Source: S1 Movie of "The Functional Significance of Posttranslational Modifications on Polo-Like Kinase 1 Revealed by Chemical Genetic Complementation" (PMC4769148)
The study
The authors use human hTERT-RPE1 retinal pigment epithelial cells whose own PLK1 is deleted and replaced by a GFP-tagged, analog-sensitive Plk1 that the drug 3-MB-PP1 inhibits. A second, Flag-tagged Plk1, designed to be drug-resistant, is added, either wild-type or with modification sites mutated, to test what those sites do.

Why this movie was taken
It shows a cell of the wild-type rescue line (GFP-Plk1AS/Flag-Plk1WT), the reference for the mutant lines. Cells were infected for 48 hours with lentivirus carrying H2B-FusionRed, which labels chromatin, then treated with 3-MB-PP1 and filmed at 37°C with a 20X objective. The frames are a single greyscale panel, presumably the H2B signal, with no printed clock or scale bar. The methods give one image every 4 min for 16 hours or more; this file has 98 frames, probably a cropped excerpt, and its exact frame interval is not stated.

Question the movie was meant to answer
With the drug present and wild-type Flag-Plk1 supplied, what does the chromatin of the cell do over time, and how long does it take?

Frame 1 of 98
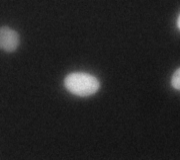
The central RPE1 cell is in interphase: its H2B, presumably the signal here, fills a smooth oval nucleus almost evenly, with no condensed threads or metaphase plate, so the chromatin is still decondensed and probably enclosed by an intact envelope. The frame cannot separate G1, S and G2. The neighbouring nuclei, partly in view, also look like interphase; one is dimmer, probably because lentiviral expression varies from cell to cell.

H2B is built into nucleosomes, so the marker follows the DNA through condensation, alignment and segregation, while spindle, centrosomes and kinetochores stay unseen. In other work, Plk1 activity rises in G2 and helps drive mitotic entry, matures centrosomes so that they build a bipolar spindle, stabilises kinetochore–microtubule attachments and later triggers cytokinesis. Without it, cells typically arrest in prometaphase with monopolar spindles and unaligned chromosomes, held by the spindle checkpoint.

Here 3-MB-PP1 should silence the GFP-Plk1AS, leaving wild-type Flag-Plk1, whose ATP pocket should not accept the bulky drug, to do all this work. The test is whether this cell enters mitosis, aligns its chromosomes and separates them promptly. Because Plk1's main tasks lie ahead, this resting nucleus does not yet show whether the rescue works; it provides the baseline.

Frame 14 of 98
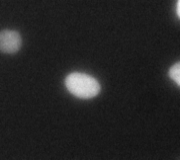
The central cell stays in interphase throughout this interval, about 52 minutes if the frames are 4 minutes apart. Its H2B still fills a smooth oval of nearly the same size, with no threads, clumping or shrinkage, so chromosome condensation has not visibly begun. Early prophase could be missed at this resolution, but mitotic entry with envelope breakdown would have destroyed this outline.

The nucleus only turns gradually by several degrees, while the neighbouring nuclei shift and one reshapes slightly. Interphase RPE1 cells are motile, and their actin and microtubule motors pull on the nucleus through LINC complexes in the envelope, so this is probably ordinary nuclear repositioning, or the whole cell turning.

The wait is not evidence for or against the rescue: a cell in G1, S or G2 would look like this, and Plk1 loss can also delay mitotic entry in other work. The mitotic clock starts only when the chromatin condenses.

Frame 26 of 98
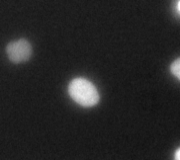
The central cell is still in interphase, about 48 more minutes on if frames are 4 minutes apart. Its H2B keeps filling a smooth oval of similar area, and the faint mottling is no stronger than the flicker between neighbouring frames, so there is no convincing sign of condensation.

The nucleus keeps turning, but not steadily: it swings one way, reverses within a few frames, then tilts well past its starting angle. A reversal fits shifting, unbalanced pulls from dynein on microtubules or from actin flow better than one constant torque, although the whole cell could be turning. The dim neighbour's nucleus migrates closer and ends slightly indented, probably deformed by its own cytoskeleton as that cell crawls; its chromatin also stays diffuse.

These cells remain motile in the drug, but that says little about Plk1, whose decisive work begins around mitotic entry. The rescue is still untested here.

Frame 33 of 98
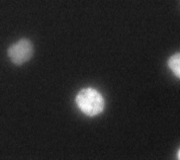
The central cell is now entering mitosis: its chromatin has begun to condense, most likely in prophase. The nucleus first brightens and shortens from an oval toward a circle over frames 29 to 32, its texture starts to roughen at frame 32, and by frame 33 H2B is clearly broken into bright clumps with darker gaps, about twice as coarse as before. The dim neighbour's nucleus stays smooth, so this is not a focus or exposure change across the field.

Underneath, rising Cdk1–cyclin B activity probably drives condensin to compact the chromosomes. The rounding probably reflects the cell loosening its adhesions and releasing the actin that flattens the nucleus; a thicker nucleus would also look brighter from above. The chromatin keeps a compact, rounded border, so the envelope is probably still intact or only just opening.

Frame 33 is a practical start for the mitotic clock. Entry is modest evidence for the rescue: in other work with a Plk1 inhibitor, about half of RPE1 cells never entered mitosis (PMC4742190), and at full inhibition few entered and hours late (PMC11962124). But some cells do enter without Plk1 activity, so alignment and segregation are the real test.

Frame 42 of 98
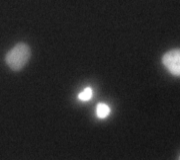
The central cell has aligned its chromosomes and separated them into two sets, so it passes the main test of the rescue. By frame 34 the rounded nuclear outline is already gone, so the envelope has probably broken down within the one frame after clear condensation. The chromatin forms a dense band flanked by looser clumps on both sides, likely prometaphase chromosomes already gathering at the spindle equator. The stragglers join it, giving a bar by frame 36 and a tight metaphase plate by frame 39. By frame 40 two masses have parted roughly at right angles to the plate, implying a bipolar spindle.

Probably all kinetochores attached, the checkpoint was satisfied and APC/C let separase cut cohesin, all between frames 39 and 40. No lagging chromatin shows between the sets, though saturation and blur could hide a fine bridge. By frame 42 the sets are about 30% farther apart and fuller, one still notched, in late anaphase or early telophase.

Condensation to separation took about 7 frames, roughly 28 minutes at 4 minutes each, with no prometaphase arrest. Separation counts for more than the plate: in the paper's movie of a Plk1Kin cell, the chromosomes also form a bar but then scatter and stay condensed without separating. This fits Flag-Plk1WT working in the drug, but one cell cannot prove that GFP-Plk1AS is silenced, and cytokinesis is unseen.

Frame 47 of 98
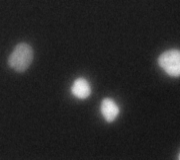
The two sets of chromosomes are leaving mitosis, each rebuilding a nucleus through telophase, probably into very early G1. By frame 43 the notched set has filled out. Over five frames (about 20 minutes at 4 minutes each) both masses enlarge, to very roughly twice their area, while H2B dims from saturation to a faintly mottled texture. The same histones are spreading through a larger volume: Cdk1 substrates are probably being dephosphorylated, chromatin is loosening, and a resealed envelope is importing protein and swelling.

The daughter nuclei move apart steadily until about frame 46, ending roughly half again as far apart, then nearly stop. Late spindle elongation may start this, and respreading daughter cells probably continue it. No bridge, laggard or micronucleus shows in the now clear gap, which weakens the earlier worry about a hidden bridge.

The similar-sized nuclei suggest balanced segregation, but do not count chromosomes. Separation favours cytokinesis, Plk1's last major task, yet without a membrane marker one binucleate cell remains possible.

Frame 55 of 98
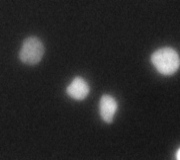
The daughter nuclei keep expanding in what is probably early G1, but more slowly than in telophase: over about 32 minutes, if frames are 4 minutes apart, each gains roughly a sixth to a fifth in area as H2B dims by about a tenth. Continued protein import and chromatin loosening probably drive this, while daughter cells respreading would also flatten the nuclei.

The nuclei have not settled: the pause near frame 46 was brief. They move slightly farther apart until about frame 50, then drift back to their frame 47 spacing. Spindle elongation would not explain the return, so cell crawling or cytoskeletal pulling is likelier. The lower daughter's nucleus stretches and tapers at the end farther from its sister, obliquely to the line between them, probably under such forces. The taper does not point toward the sister, and no chromatin spans the gap, so a trapped bridge is unlikely.

No micronucleus appears, which further supports clean segregation with Flag-Plk1WT. Close spacing alone does not indicate failed cytokinesis; abscission remains unseen.

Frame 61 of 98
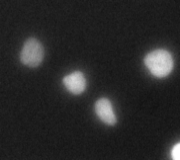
The daughter nuclei, probably in early G1, have nearly stopped expanding and are mainly being moved and reshaped by their cells. Over about 24 minutes, if frames are 4 minutes apart, each spreads by less than a tenth. The fast phase of protein import and chromatin loosening has therefore probably slowed. H2B dims slightly in both, the lower one more; the dim neighbour holds its brightness and the bright one loses only 2–3%, so bleaching is unlikely to be the main cause. Slight flattening or a small focus change fits better.

The sisters reverse their earlier approach and part by roughly a fifth, each shifting away from the other. The lower daughter's nucleus bends from frame 58, becoming concave on one flank, and its tapered end swings to point away from its sister; the upper one keeps a blunt point on its outer side. Both shapes fit outward traction by two spreading, crawling cells, with the thin young lamina yielding to cytoskeletal forces, but the cytoskeleton is unlabelled.

No chromatin strand or micronucleus appears as the gap widens. Independent movement mildly favours completed cytokinesis, without showing abscission.

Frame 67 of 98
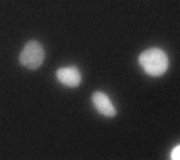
The daughter nuclei, probably still in early G1, are being repositioned by their cells while their chromatin stays much the same. Over about 24 minutes, if frames are 4 minutes apart, H2B brightness and nuclear area hold nearly steady, supporting the end of rapid post-mitotic expansion.

Both sisters now shift in broadly the same direction, toward the dim neighbour's side, and the spacing between them grows only slightly. The dim neighbour's nucleus moves differently, so stage drift alone cannot explain this. The upper nucleus widens into a blunt oval. The lower one loses much of its bend and turns its long axis closer to the line between the sisters, probably through shifting cytoskeletal pull.

Outward traction alone, suggested earlier, does not fit the lower nucleus following its sister. Two cells crawling together, still joined by a midbody, or one binucleate cell could do this, so the movement no longer favours completed cytokinesis. No chromatin bridge or micronucleus appears.

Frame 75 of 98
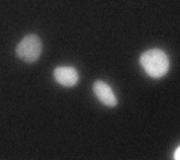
The daughter nuclei, probably in early G1, keep their chromatin decondensed and roughly constant in size and H2B brightness while they are being moved unequally. Over about 32 minutes, if frames are 4 minutes apart, the lower nucleus travels about a third of its length, fastest up to about frame 70. The upper one makes a small sideways shift and largely stops by frame 71. One neighbour's nucleus barely moves, so stage drift cannot explain this; the cell is probably crawling, or its cytoskeleton is pulling the nucleus.

The lower nucleus swings around the side of its sister, with spacing down only slightly, and evens out from a taper to a regular ellipse, suggesting less local pulling. Its axis keeps its direction as the line between the sisters rotates, so the earlier alignment was transient.

Such unequal motion weakens the idea of coordinated travel, but daughters joined by a flexible midbody, or nuclei in one cell, could also move this way. Still no bridge or micronucleus appears more than two hours after segregation, supporting a clean division with Flag-Plk1WT.

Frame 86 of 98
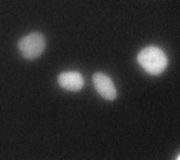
The daughter nuclei, probably still in G1, drift steadily back together while their chromatin stays decondensed. Over about 44 minutes, if frames are 4 minutes apart, their centres close by roughly a fifth. Both contribute: the upper nucleus comes down and inward while the lower climbs. The flanking nuclei shift only modestly, so stage drift cannot explain the convergence. Microtubule motors or cell crawling probably drive it.

The sisters now differ: the lower nucleus widens by about 15% in area and dims by about a tenth, mostly over frames 78 to 84, while the upper barely changes. The lower nucleus's total H2B signal stays nearly constant, so the same histones are probably spread over a flatter nucleus as its cell spreads. A change this quick, roughly 24 minutes, fits flattening better than gradual growth but does not exclude swelling. The earlier arrest of expansion therefore does not hold for this sister's outline.

Nuclei also approach when a furrow regresses, so this convergence leaves cytokinesis open; adjacent or midbody-linked daughters could do the same. The faint haze in the gap looks like overlapping blur, not a chromatin bridge, and no micronucleus has appeared about three hours after segregation.

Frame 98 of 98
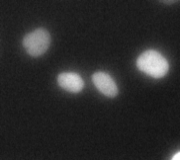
The daughter nuclei, probably still in G1, stop converging and settle with a clear gap between them. Over about 48 minutes, if frames are 4 minutes apart, their spacing barely changes while each turns in place, so their long axes become more nearly parallel. Neither nucleus clearly changes in area or H2B brightness, so the lower sister keeps its earlier widening without adding to it. The dim neighbour's nucleus shifts and the bright one becomes more oval, so cytoskeletal remodelling of nuclei is not special to the divided cell.

The end of the approach gives no added support to furrow regression, but H2B alone cannot distinguish two daughter cells from one binucleate cell.

With the drug present and Flag-Plk1WT supplied, this cell went from visible condensation to separated chromosomes in about 7 frames, roughly 28 minutes. Both nuclei then stayed decondensed, without a visible bridge or micronucleus, for nearly four hours. That matches successful rescue of chromosome segregation. Proof needs the drug-treated line without Flag-Plk1, and many more cells.

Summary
H2B is part of the chromatin, so its signal follows condensation, alignment and segregation. In other work, Plk1 supports these steps by maturing centrosomes and stabilising kinetochore attachments. Here 3-MB-PP1 should silence GFP-Plk1AS, leaving Flag-Plk1WT to do this work. All times assume 4 minutes per frame.

The cell stayed in interphase for about two hours, its nucleus turning and shifting. The nucleus rounded over frames 29–32, and chromatin was clearly clumped by frame 33 (about 128 minutes), probably in prophase. The nuclear outline was gone by frame 34, with chromosomes already gathering in a band. They formed a bar by frame 36 and a tight plate by frame 39, and had separated by frame 40 (about 156 minutes).

Both sets then decondensed and enlarged, quickly until frame 47 and more slowly until about frame 55, probably as nuclear envelopes re-formed and imported protein. The daughter nuclei, probably in G1, moved apart, later converged and settled, with no visible bridge or micronucleus through frame 98.

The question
With drug and Flag-Plk1WT present, the chromatin condensed, aligned and split into two similar sets that rebuilt nuclei. Visible condensation to separation took about 7 frames (33–40), roughly 28 minutes; a recognisable bar lasted about 4 frames (36–39) and the tight plate split within one frame (39–40). Frames 42–98 show decondensation and no visible segregation error.

The movie answers what this cell's chromatin did clearly, but the duration only partly, because the frame interval is not stated. It fits functional rescue. The paper's movie of a Plk1Kin cell gives a contrast: the chromosomes form a bar, then scatter into a round mass that stays condensed to the end, although a neighbour in that field does separate its chromosomes. Neither movie proves rescue: this one has no drug-treated control without Flag-Plk1, does not show that GFP-Plk1AS is inhibited, and follows one division. Cytokinesis is unresolved.

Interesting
1. The sister nuclei diverged over frames 75–86: the lower one widened by about 15% and dimmed by about a tenth, mostly within frames 78–84, while the upper changed little. Its total H2B signal stayed nearly constant, so quick flattening as that daughter spreads is likelier than growth. I am fairly sure of the difference, less of the cause. Confocal volumes and a cell-cycle reporter in many sister pairs would separate them.

2. The daughter nuclei, after a brief approach over frames 50–56, parted until about frame 65, then returned by frame 98 to roughly their frame 55 spacing. A persistent midbody, crawling cells or one shared cytoplasm could explain this. The movement is clear; the mechanism is not. Membrane and midbody markers, with laser cutting of any bridge, would test it.

3. A neighbour at the field edge saturates whenever enough of it is in view, as in frames 55, 67 and 98. Its visible border is smooth and curved about like an interphase nucleus, so high H2B expression is probably the simplest reading; a cell arrested in mitosis or dying is not excluded. I have low confidence, since it is mostly outside the field. The uncropped movie at lower exposure, with phospho-H3 and caspase staining, would tell; arrest would suggest that rescue varies between cells.

